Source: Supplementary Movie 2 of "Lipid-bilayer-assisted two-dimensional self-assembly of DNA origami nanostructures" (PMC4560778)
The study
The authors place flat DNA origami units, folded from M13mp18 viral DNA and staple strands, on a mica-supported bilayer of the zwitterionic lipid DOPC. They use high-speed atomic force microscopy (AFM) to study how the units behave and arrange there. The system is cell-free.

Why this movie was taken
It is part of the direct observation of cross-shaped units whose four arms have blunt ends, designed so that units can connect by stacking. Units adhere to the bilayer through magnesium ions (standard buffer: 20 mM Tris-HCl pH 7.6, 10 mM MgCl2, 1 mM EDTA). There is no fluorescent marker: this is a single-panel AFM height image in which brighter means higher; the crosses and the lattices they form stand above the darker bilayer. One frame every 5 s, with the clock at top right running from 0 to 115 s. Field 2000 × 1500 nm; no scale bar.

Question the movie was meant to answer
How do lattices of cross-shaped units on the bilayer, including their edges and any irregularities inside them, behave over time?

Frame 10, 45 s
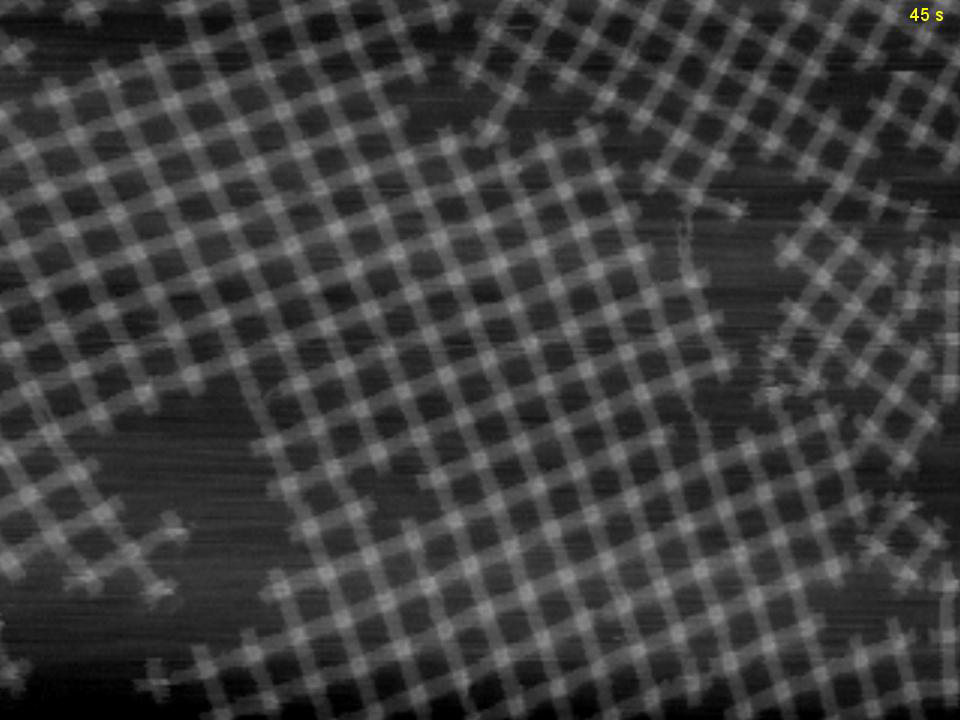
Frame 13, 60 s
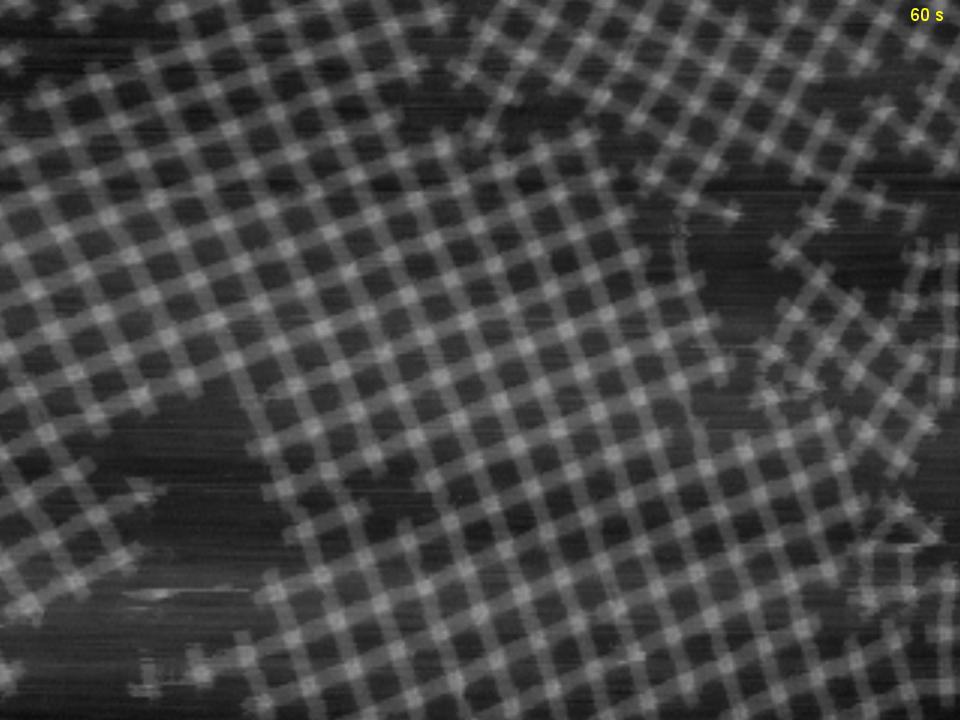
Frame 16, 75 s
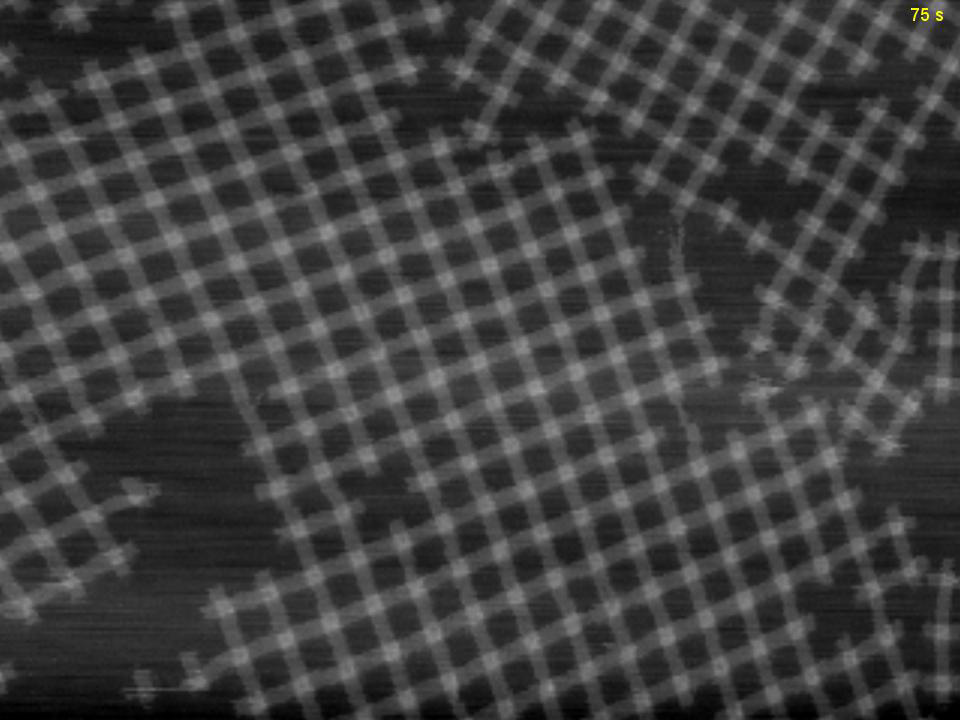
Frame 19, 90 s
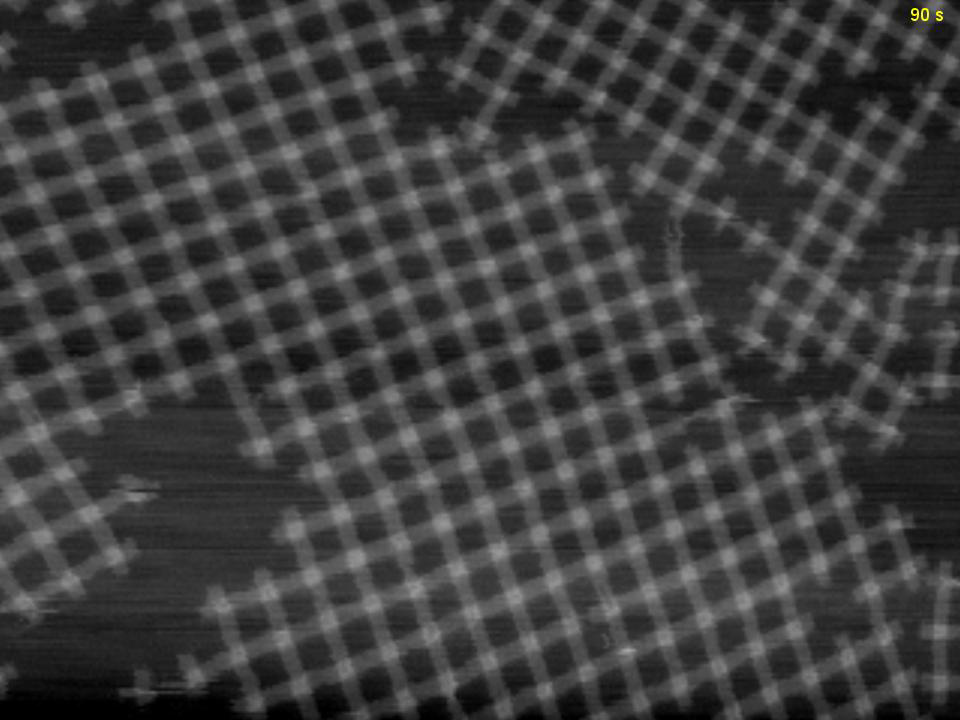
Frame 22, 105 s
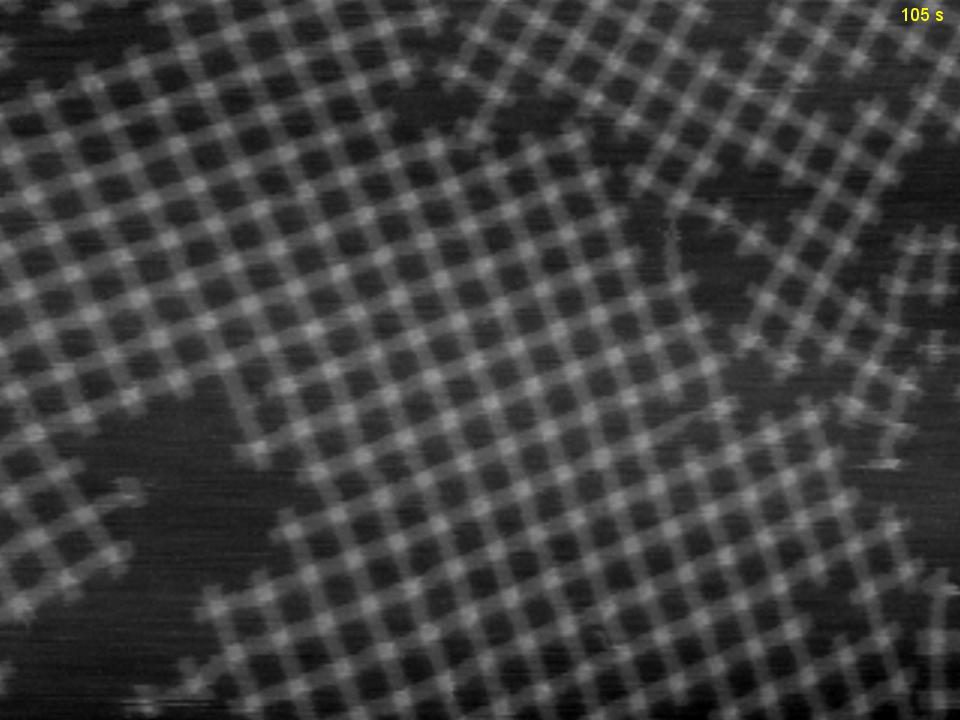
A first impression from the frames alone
A small lattice moves and turns as an intact raft and becomes continuous with a larger, misoriented lattice. Seen: the fragment's crosses can be followed individually while it shifts about 15 nm per frame and turns a few degrees toward the tilted patch. A single-file kinked junction is replaced by a strip two crosses wide, and strip and fragment are continuous by 75 s. The main lattice interior stays still. Known: blunt-end stacking is reversible, and magnesium-bridged DNA can slide on fluid DOPC. Inference: grain merging here does not need unit-by-unit dissolution and regrowth. A second row of contacts may act as a lever that locks in the angle, with rotation going from a hinged single chain to a clamped double row.

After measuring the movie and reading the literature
DNA lattice fragment slides, turns and docks
On a fluid membrane, one patch of about a dozen cross-shaped DNA tiles slid about 60 nm and turned by roughly 7 degrees until its grid lined up with a bigger patch, while the tiles at the joint between the two were rearranged.

What cannot be tested comes first: this is one event, the tiles are unlabelled, and scan force and direction were not varied. The motion is measured; its cause is not.

The event is real. At the far right, a fragment of about a dozen crosses sits between a tilted upper patch and the main lattice. All nine tracked crosses were found in all 24 frames. For the 65 s before the event the fragment stays in place, give or take a few nanometres, with its grid 6-9 degrees away from that of the patch. Between 65 and 80 s it shifts 21, 24 and 15 nm in successive frames. The misfit drops from 8.5 to 1.6 degrees and then averages 0.1 (SD 1.1), whichever single cross is left out. The main lattice holds its angle. The patch is not perfectly still: it tilts 2.5 degrees at 45-50 s and returns by 75 s, supplying about 2 degrees of the change. Steps stay under half a lattice spacing, so wholesale dissolution and regrowth is very unlikely.

Two parts of the first reading need correcting. First, unit exchange is not absent; it is concentrated at the junction. At 55 s two junction crosses are lost, leaving a single kinked chain. At 65-75 s new crosses build the two-wide strip and the old tip unit is pushed aside. Second, a second row of contacts does not by itself lock the angle: two contacts were present for the first 50 s and the misfit stayed. Loss of misfit units may have freed the fragment, but the misfit did not fall in the frames between loss and motion, so this is only a suggestion.

In frame 16 the three bonds linking the docking corner to the rest are stretched, and normal again a frame later. Either a seam opened briefly or the jump happened during the scan. Line-wide baseline steps near the junction and raft mean tip help cannot be ruled out.

Movie 1 offers one weaker repeat: a fragment hanging by one visible link is 10-12 degrees off through frame 44 and within 4.5 degrees from frame 46. It is cut by the image edge, rests on two nodes per side, and shows no trimming.

The paper describes lattice fusion by exchange of monomers and oligomers, draws mobile rafts (Fig. 1), and shows fragments of this size (Supp. Fig. 4). It uses this movie for defect filling; the docked fragment is unmarked in Fig. 3c. Rotation of small grains during merging is known in colloids. What is new is the measured case.

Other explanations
1. Drift or scan distortion: against, because the main lattice is steady to 0.6 deg over f3-24, the raft step is 0.2-3.0 nm in f7-14, and the misfit change is many times its SD. About 0.02.
2. Dissolution and regrowth of the raft: against, because all nine nodes are present in every frame with steps under half a bond. True only of the junction. About 0.05.
3. Second contact row as a lever that locks the angle (the reader's mechanism): not isolated. Against: two contacts in f1-11 left a 6-9 deg misfit; in Movie 1 a fragment aligned with only one link visible, though others may lie below the frame. For: the misfit falls mainly as the in-register two-wide seam forms. About 0.15.
4. Tip-assisted motion: cannot be excluded. f15 and f17 have line-wide baseline steps near y=185 and y=290, close to the junction and raft top. Motion was oblique to the fast axis. Some contribution about 0.3; sole cause about 0.1.
5. Docking corner snaps first, the rest one frame later (bonds opened by about 4-6 px in f16): one rigid jump during an upward slow scan gives the same picture; scan direction is not stated. Undecided.
6. Patch turning to meet the raft: about 2 of 6.4 deg only.

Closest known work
PMC4560778 (source, opened) is nearest in material: same fusion and boundary exchange, mobile rafts drawn in Fig. 1, oligomers of this size shown; no raft rotation or angle measured.
PMC10427646 (colloidal crystals, passages opened) is nearest in mechanism: small nuclei move and rotate more easily than large ones and align during coalescence; it cites oriented attachment of nanocrystals in liquid. Differs in material and bond type; the passages read do not describe junction trimming.
PMC9268156 (review, passages opened): boundary rearrangement of these lattices gives one larger lattice of uniform orientation, with multimers associating and dissociating; no raft rotation in the passages read.
PMC9853508 (review, passages opened): domain fusion from the source and defect annealing on mica; no raft rotation in the passages read.
PMC12058615 (mica, passages opened): defects persist at grain boundaries; no rotation found in the passages read.
Left as new: a tracked, measured rotation-and-docking event of a stacked DNA origami fragment on a bilayer, with its junction exchange resolved cross by cross.

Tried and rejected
Drift as cause. Single-node error as cause: leave-one-out keeps the result. A strictly rigid 'intact' raft: f16 opens along one line, or was caught mid-jump. Lever/clamp mechanism: two contacts existed earlier without alignment. A fully static patch: it tilted about 2.5 deg at f10-11 and returned. FFT-based orientation returned no output. A second small fragment at lower right (f7-14, rocking; aligned crosses in f15) changes too much between frames to tell rotation from exchange. Movie 1's early lower-right flap (f2-17) moves too fast to track. Not run: varying force, scan direction or frame rate; impossible with these files.

